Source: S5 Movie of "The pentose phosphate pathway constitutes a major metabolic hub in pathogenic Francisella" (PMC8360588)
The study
The authors inactivate, one at a time, four genes of the pentose phosphate pathway (tktA, rpiA, rpe, talA) in the intracellular bacterium Francisella novicida, and compare the mutants with wild type in culture media, macrophages and flies, and by proteomics and metabolomics.

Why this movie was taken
It is one of five matching films (wild type and four mutants) following infection live. This one shows the talA mutant (transposon insertion in the transaldolase gene, called ΔtalA). J774.1 mouse macrophage-like cells with a red nuclear protein (mKate2) were infected at 100 bacteria per cell with bacteria constitutively expressing GFP (green). After 1 h they were washed, then kept in glucose-containing DMEM with gentamicin to remove extracellular bacteria. Single panel: phase contrast (grey) with red and green fluorescence overlaid, IncuCyte S3, 20X objective. One image every 20 min; printed clock 00:00 to 48:00 (hours:minutes), with zero apparently just after the wash. Scale bar 200 µm.

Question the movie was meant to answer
How do the amount and distribution of green bacterial signal, and the macrophages themselves, change over 48 h, if at all?

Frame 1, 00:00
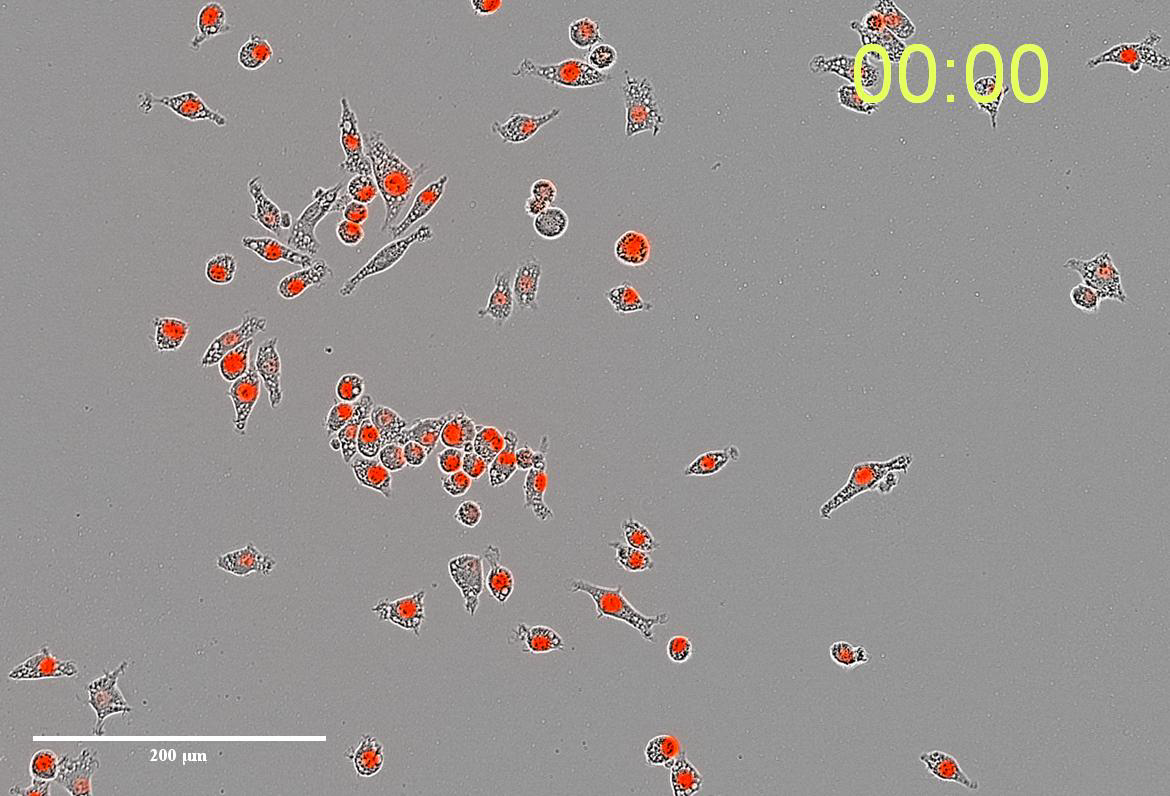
These macrophages are hosts for a bacterium that normally turns their cytosol into its growth niche. In wild-type infections, *F. novicida* is engulfed, escapes the phagosome within the first hours using its type VI secretion system, and multiplies in the cytosol until the host dies, often by inflammasome-driven pyroptosis. The ΔtalA mutant lacks transaldolase, which exchanges carbon between sedoheptulose-7-phosphate and glyceraldehyde-3-phosphate to give erythrose-4-phosphate and fructose-6-phosphate, linking pentose and aromatic precursors to central sugar metabolism. The film asks whether the bacterium can still multiply inside cells without that link. Because gentamicin kills bacteria outside, a rising GFP signal should mainly report intracellular growth.

At the start, the macrophages look largely intact and adherent. Many are spread or spindle-shaped with tapered processes, while others are round, alone or packed into clusters, a mixture common in J774 cultures. Their cytoplasm is full of vesicles and granules, fitting active endocytic cells, though these cannot be identified as bacterial compartments. Nuclear mKate2 varies widely and is faint or undetectable in some cells, probably from uneven expression. No GFP is discernible, so any internalised bacteria are probably too few per cell to detect at this magnification; uptake cannot be judged yet.

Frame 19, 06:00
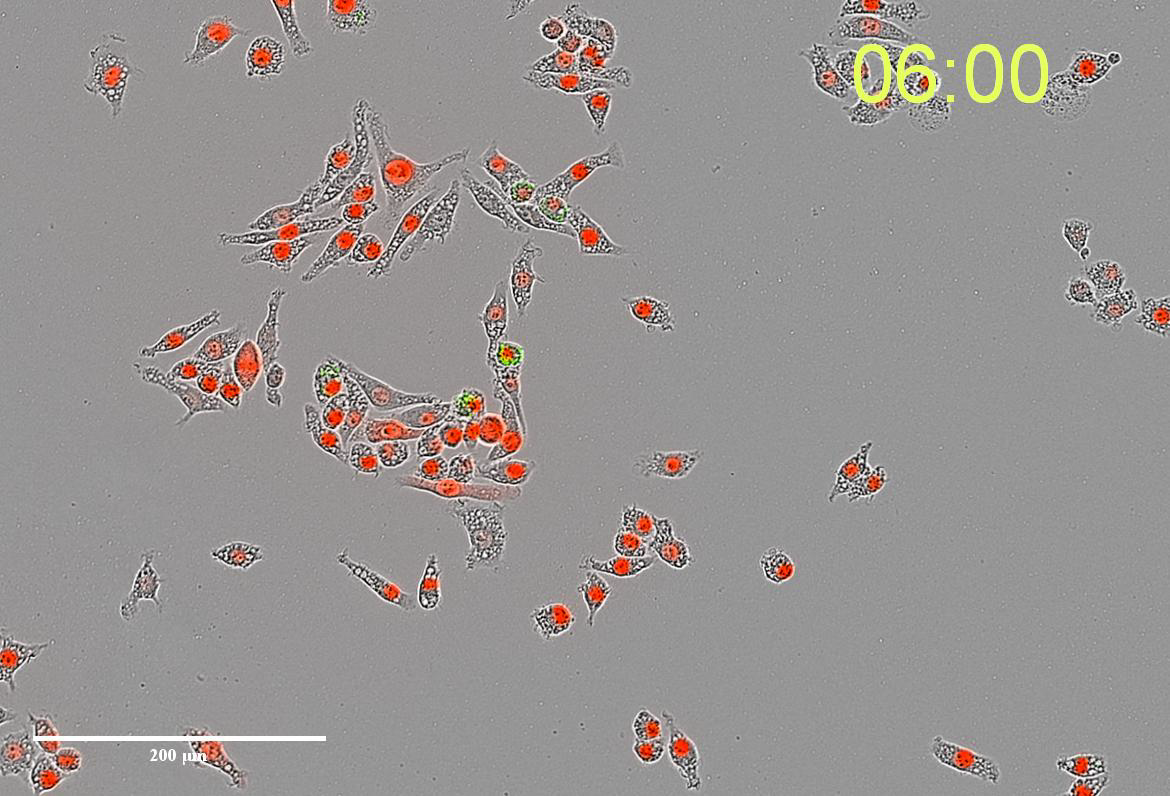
The ΔtalA bacteria have probably begun multiplying inside a small minority of macrophages, so losing transaldolase does not appear to prevent intracellular growth. GFP becomes detectable at about 3 to 4 h and then strengthens. By 06:00 roughly half a dozen cells carry it, including one above the dense cluster that was faint at 04:00 and is now bright. With gentamicin outside, growth inside that cell is the likeliest source, though further GFP accumulation per bacterium could contribute. The delay fits phagosomal escape followed by cytosolic replication, but the granular signal around the nucleus cannot distinguish cytosol from vacuole.

Most macrophages remain GFP-negative despite 100 bacteria per cell, probably because few bacteria entered, or survived and escaped the phagosome. The GFP-positive hosts still keep their outlines, and mKate2 nuclei remain visible in several. The population as a whole stays healthy: cells migrate and elongate, and some divide, with rounded cells showing diffuse mKate2 followed by adjacent daughter pairs.

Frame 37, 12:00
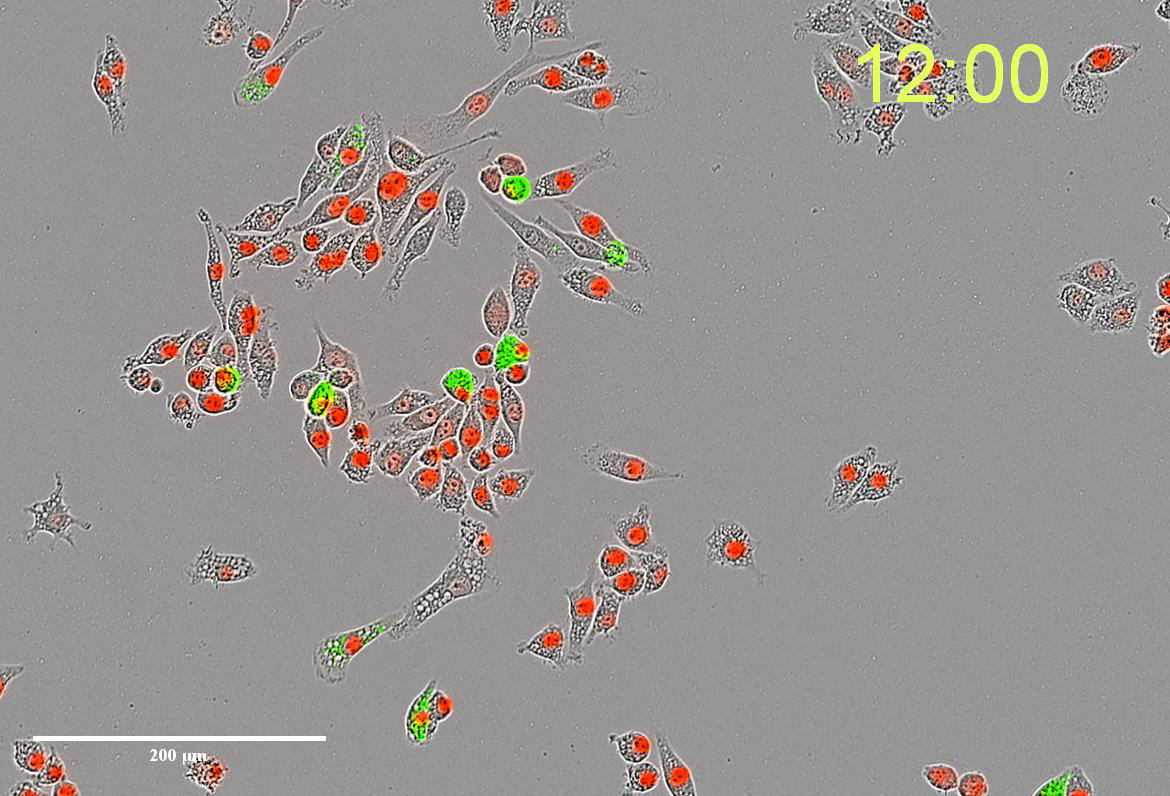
The ΔtalA bacteria are now multiplying substantially inside a minority of macrophages, strengthening the case that they can grow without transaldolase. In the hosts already positive at 06:00, scattered GFP grains have intensified and merged until they fill much of the cell body, in some pushing aside or masking the mKate2 nucleus. Such filling fits cytosolic replication, though it does not prove it. The brightest hosts become rounder, yet none visibly bursts, so pyroptosis, if triggered, has not yet lysed them.

About ten or eleven cells are now GFP-positive. Several appear between 08:00 and 12:00 far from the early hosts, while many immediate neighbours stay negative. This suggests delayed replication of bacteria taken up at the start rather than cell-to-cell spread, although migration or inheritance at division could contribute.

GFP-negative macrophages keep migrating and dividing. Beneath the dense cluster, a large vacuolated macrophage contacts small mKate2-bearing fragments, probably remnants of a dying neighbour being cleared.

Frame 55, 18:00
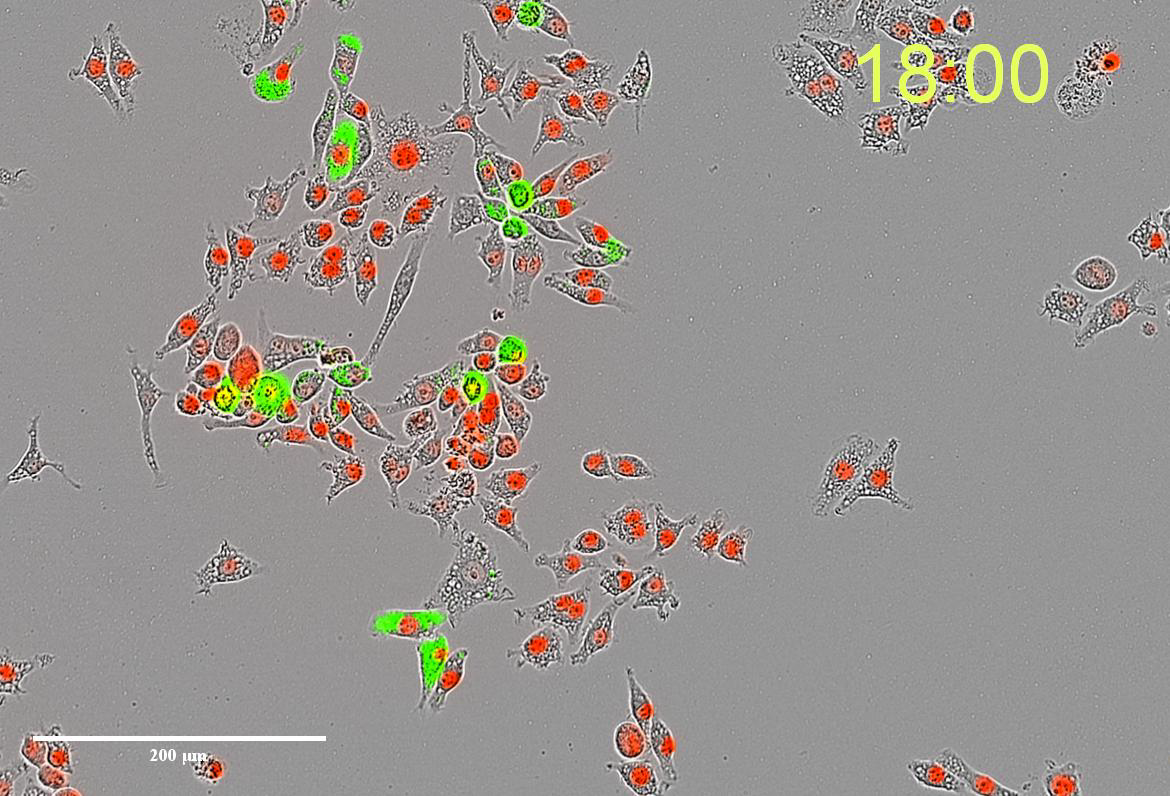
The ΔtalA bacteria keep accumulating in their hosts, one host now seems to lose its membrane, and GFP is also appearing in macrophages touching loaded ones. The early hosts are packed with signal, some spread with an mKate2 nucleus still visible, others compact and round.

The clearest change is left of the dense cluster. One heavily loaded host rounds up by 17:00 beside a cell rimmed with GFP grains. Within 20 minutes it becomes a broad, GFP-filled body with little mKate2, still present at 18:00, and several neighbours carry scattered grains. Loss of the soluble nuclear protein while GFP stays fits a failing plasma membrane with most bacteria trapped inside, although the body has not yet come apart. The large vacuolated macrophage below the cluster touches an infected cell from about 13:40 and carries clear specks by 16:20. This makes local spread more plausible than at 12:00, by debris uptake or by trogocytosis, in which macrophages acquire viable *Francisella* from infected cells by contact (PMC4786427). Delayed replication remains possible.

Most macrophages stay GFP-negative and keep dividing, several rounding up and then separating into daughter pairs, so infection is not yet limiting the population.

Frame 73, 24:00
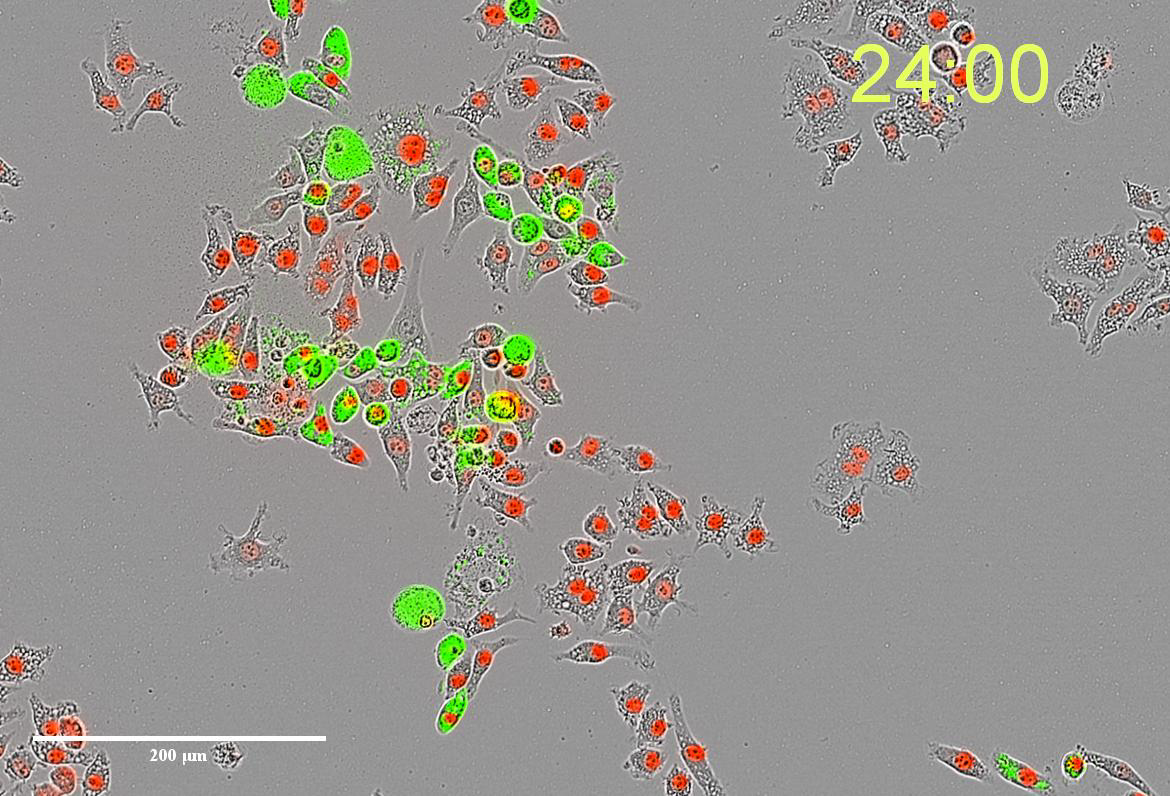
Infection by ΔtalA is now expanding locally, and hosts are dying, including a lightly loaded one. The broad GFP-filled body left of the dense cluster has come apart by 18:20, and over the next hours many cells around it brighten and round up. A similar swollen body appears in the dense cluster at 22:00 and has collapsed by 23:00. This supports spread through uptake of bacteria-laden remnants or contact transfer, despite gentamicin, more strongly than before.

Hosts away from these clusters balloon into round, GFP-filled bodies and lose nuclear mKate2, the upper one between 20:40 and 21:20. Such swelling suggests lytic death, possibly pyroptosis, with most bacteria held inside the corpse. The large vacuolated macrophage dies with only scattered grains: at 21:40 its vacuoles vanish and its nucleus loses mKate2, then shrinks as the cell becomes a flat, motionless ghost. A heavy load is therefore not a condition of host death here, though the cause is not shown.

Division also passes bacteria on. A grain-bearing macrophage in the lower group rounds at 19:20 and splits by 19:40; one daughter keeps most of the GFP and fills over the following hours. At the lower edge, two macrophages turn positive that had been next to a GFP-positive host at 15:00, so transfer is as likely as delayed replication. Macrophages far from the infected groups mostly remain GFP-negative and healthy.

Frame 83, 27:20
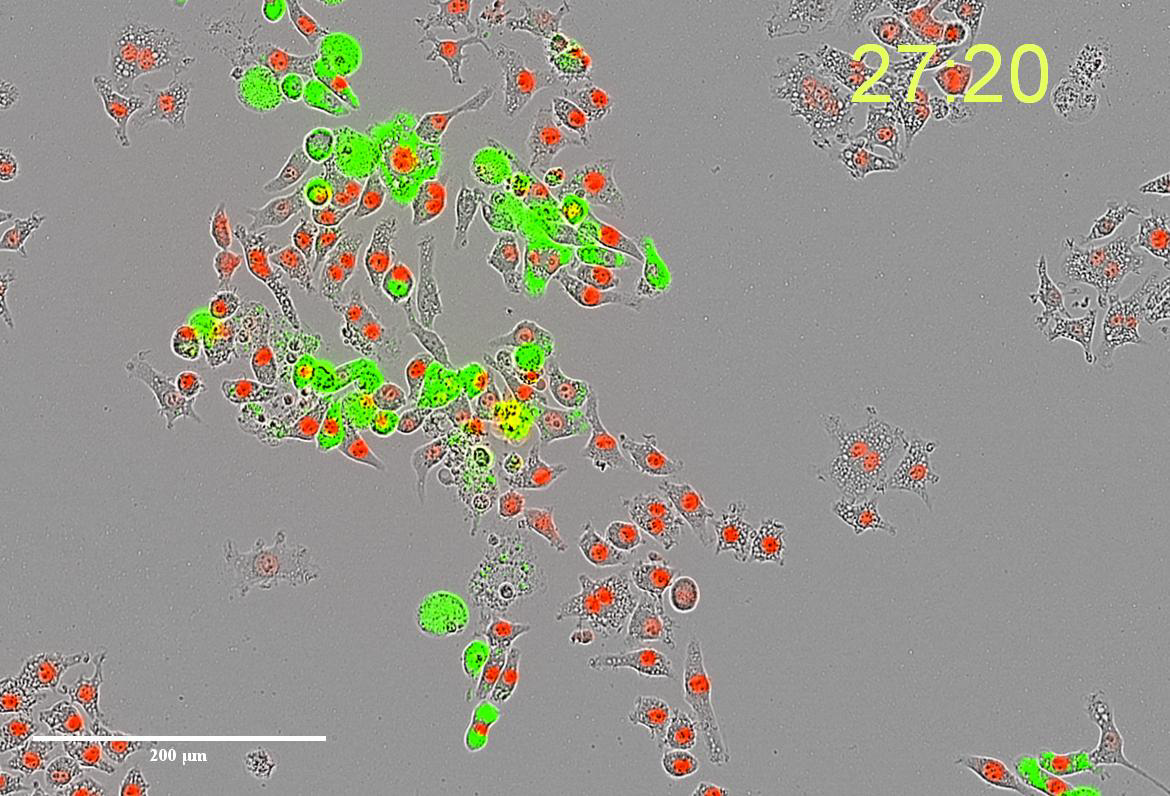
The ΔtalA bacteria now seem to be growing in macrophages that acquired them from dying neighbours. The large, vesicle-rich macrophage touching the ballooned upper corpse held only scattered GFP grains at 24:00. Its signal climbs from about 24:40, filling much of the cytoplasm around an intact mKate2 nucleus by 27:20. Total GFP in it rises about twelvefold between 24:00 and 27:20, roughly one doubling per hour, a pace that favours live bacteria multiplying over engulfed dead ones, though continued uptake from the corpse could add to it.

Uptake of a whole remnant is visible elsewhere. A round, GFP-filled body at the upper edge of the dense cluster touches several macrophages from 24:40, and by 26:40 one encloses it beside its own intact nucleus. The body stays compact, so engulfment has not yet led to spread of GFP through that cell. The vacuolated macrophage below the cluster remains a ghost with the same sparse grains.

In the group to the right of the newly filled host, an infected cell swells around 25:00 and GFP spreads over adjacent cells, some still with mKate2 nuclei. Another upper host balloons by 26:20.

GFP also increases in the remote lower-edge group. The distant right-hand macrophages remain GFP-negative, and one rounds up and divides, so spread still follows contact with infected cells.

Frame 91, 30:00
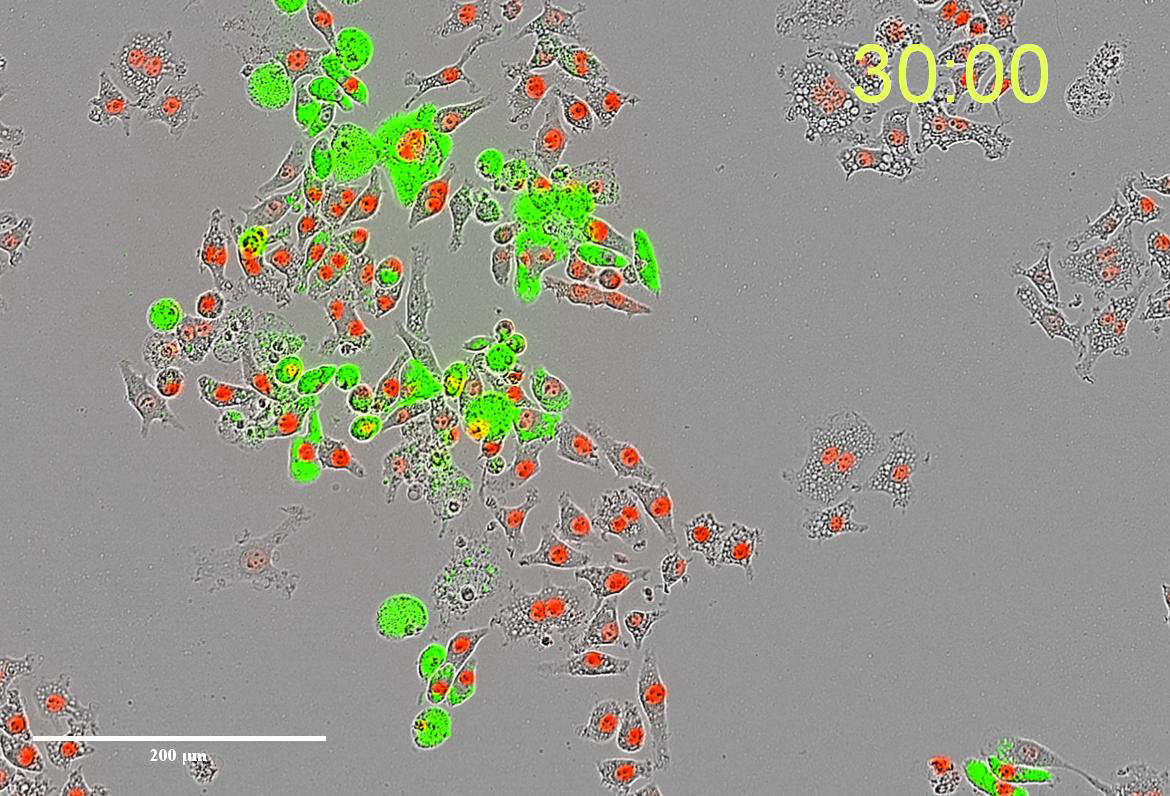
The ΔtalA-loaded hosts continue to die, and one now shows the order of events. A compact, GFP-filled macrophage in the dense cluster has mKate2 spread throughout its body from 27:20 to 29:00, so its nucleus no longer confines the protein. By 29:40 it has swollen and lost most mKate2 but kept its GFP. This fits plasma-membrane failure that lets soluble protein leak out while bacteria stay trapped; pyroptosis remains a guess. In the right-hand group, a GFP-filled host swells at 28:40, and in the same 20 minutes a macrophage touching it, with little GFP, releases mKate2 into its cytoplasm and is left with a pale, shrunken nucleus. Death may not require a heavy load, but a lysing neighbour could contribute.

Local spread continues. The lowest host in the column below balloons by 28:40, while two adjacent macrophages gain GFP around intact nuclei. The large macrophage beside the upper corpse fills further. Several macrophages between it and the dense cluster go from specks at about 28:00 to clear GFP around intact nuclei by 30:00. At the lower edge, a pale macrophage gains its first clear grains at about 29:00 while the infected host it touches still has an intact nucleus, so contact transfer is plausible, although a probable corpse lies close by.

Near that group, a macrophage without visible GFP rounds, blebs and stays compact, perhaps by apoptosis. Distant right-hand cells remain GFP-negative.

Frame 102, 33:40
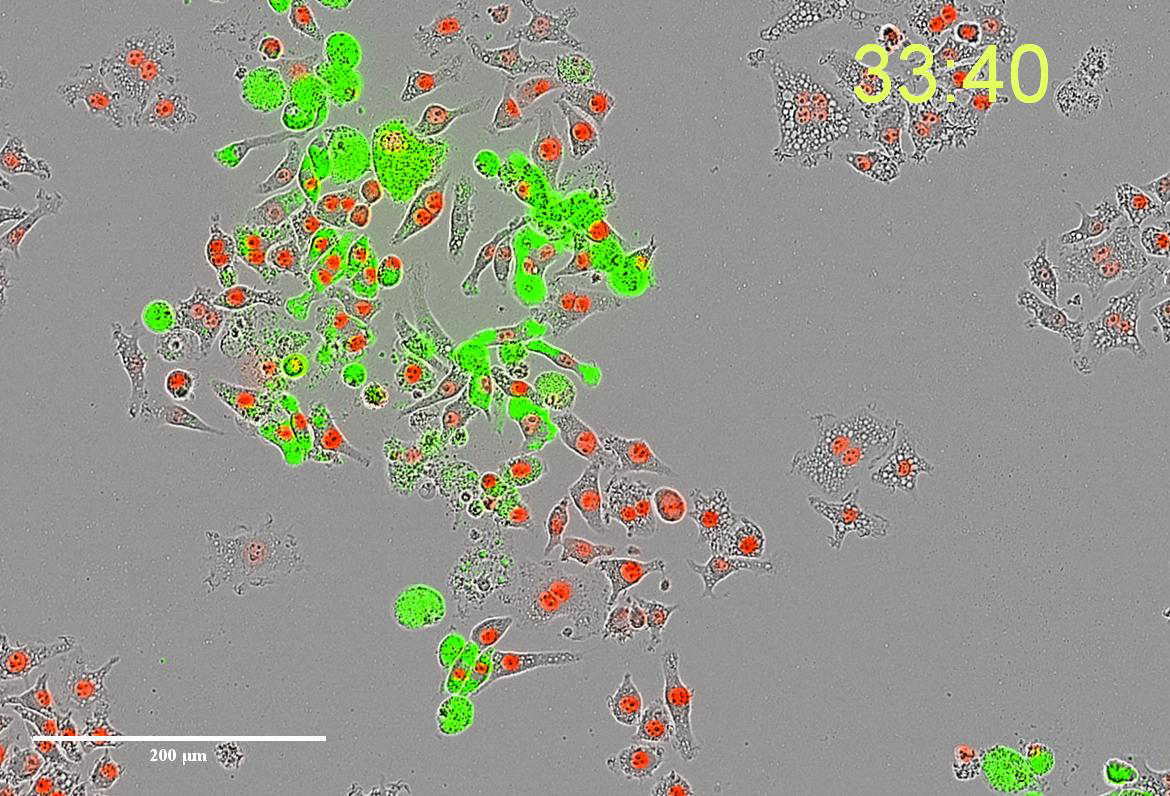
The ΔtalA bacteria have now completed a second round in at least one host. The large macrophage beside the upper corpse, whose GFP began climbing near 24:40, stays bright with a well-defined nucleus until 33:20. By 33:40 its GFP is coarser and its nucleus rounded and pale with weaker mKate2, fitting sudden membrane failure within 20 minutes. Its total GFP falls by less than a tenth, so most bacteria stay inside. About eight hours of accumulation followed by death strengthens the case for live, growing bacteria there.

Left of there, a host with mixed mKate2 and GFP breaks up by 31:20, and the macrophage touching it carries GFP grains straight afterwards, as expected if it took up remnants. Other macrophages nearby fill by 33:40, but they already held GFP at 30:00, so their rise fits growth of bacteria acquired earlier rather than this release. Two elongated hosts in the right-hand group balloon by 31:20. At the lower edge one host starts to balloon at 30:20 and others round up later, among them the pale macrophage that had only grains at 29:00.

A sparsely loaded upper macrophage swells with diffuse mKate2 at 32:00, then loses it, again suggesting that lysis does not require heavy loading. Distant right-hand cells remain GFP-negative.

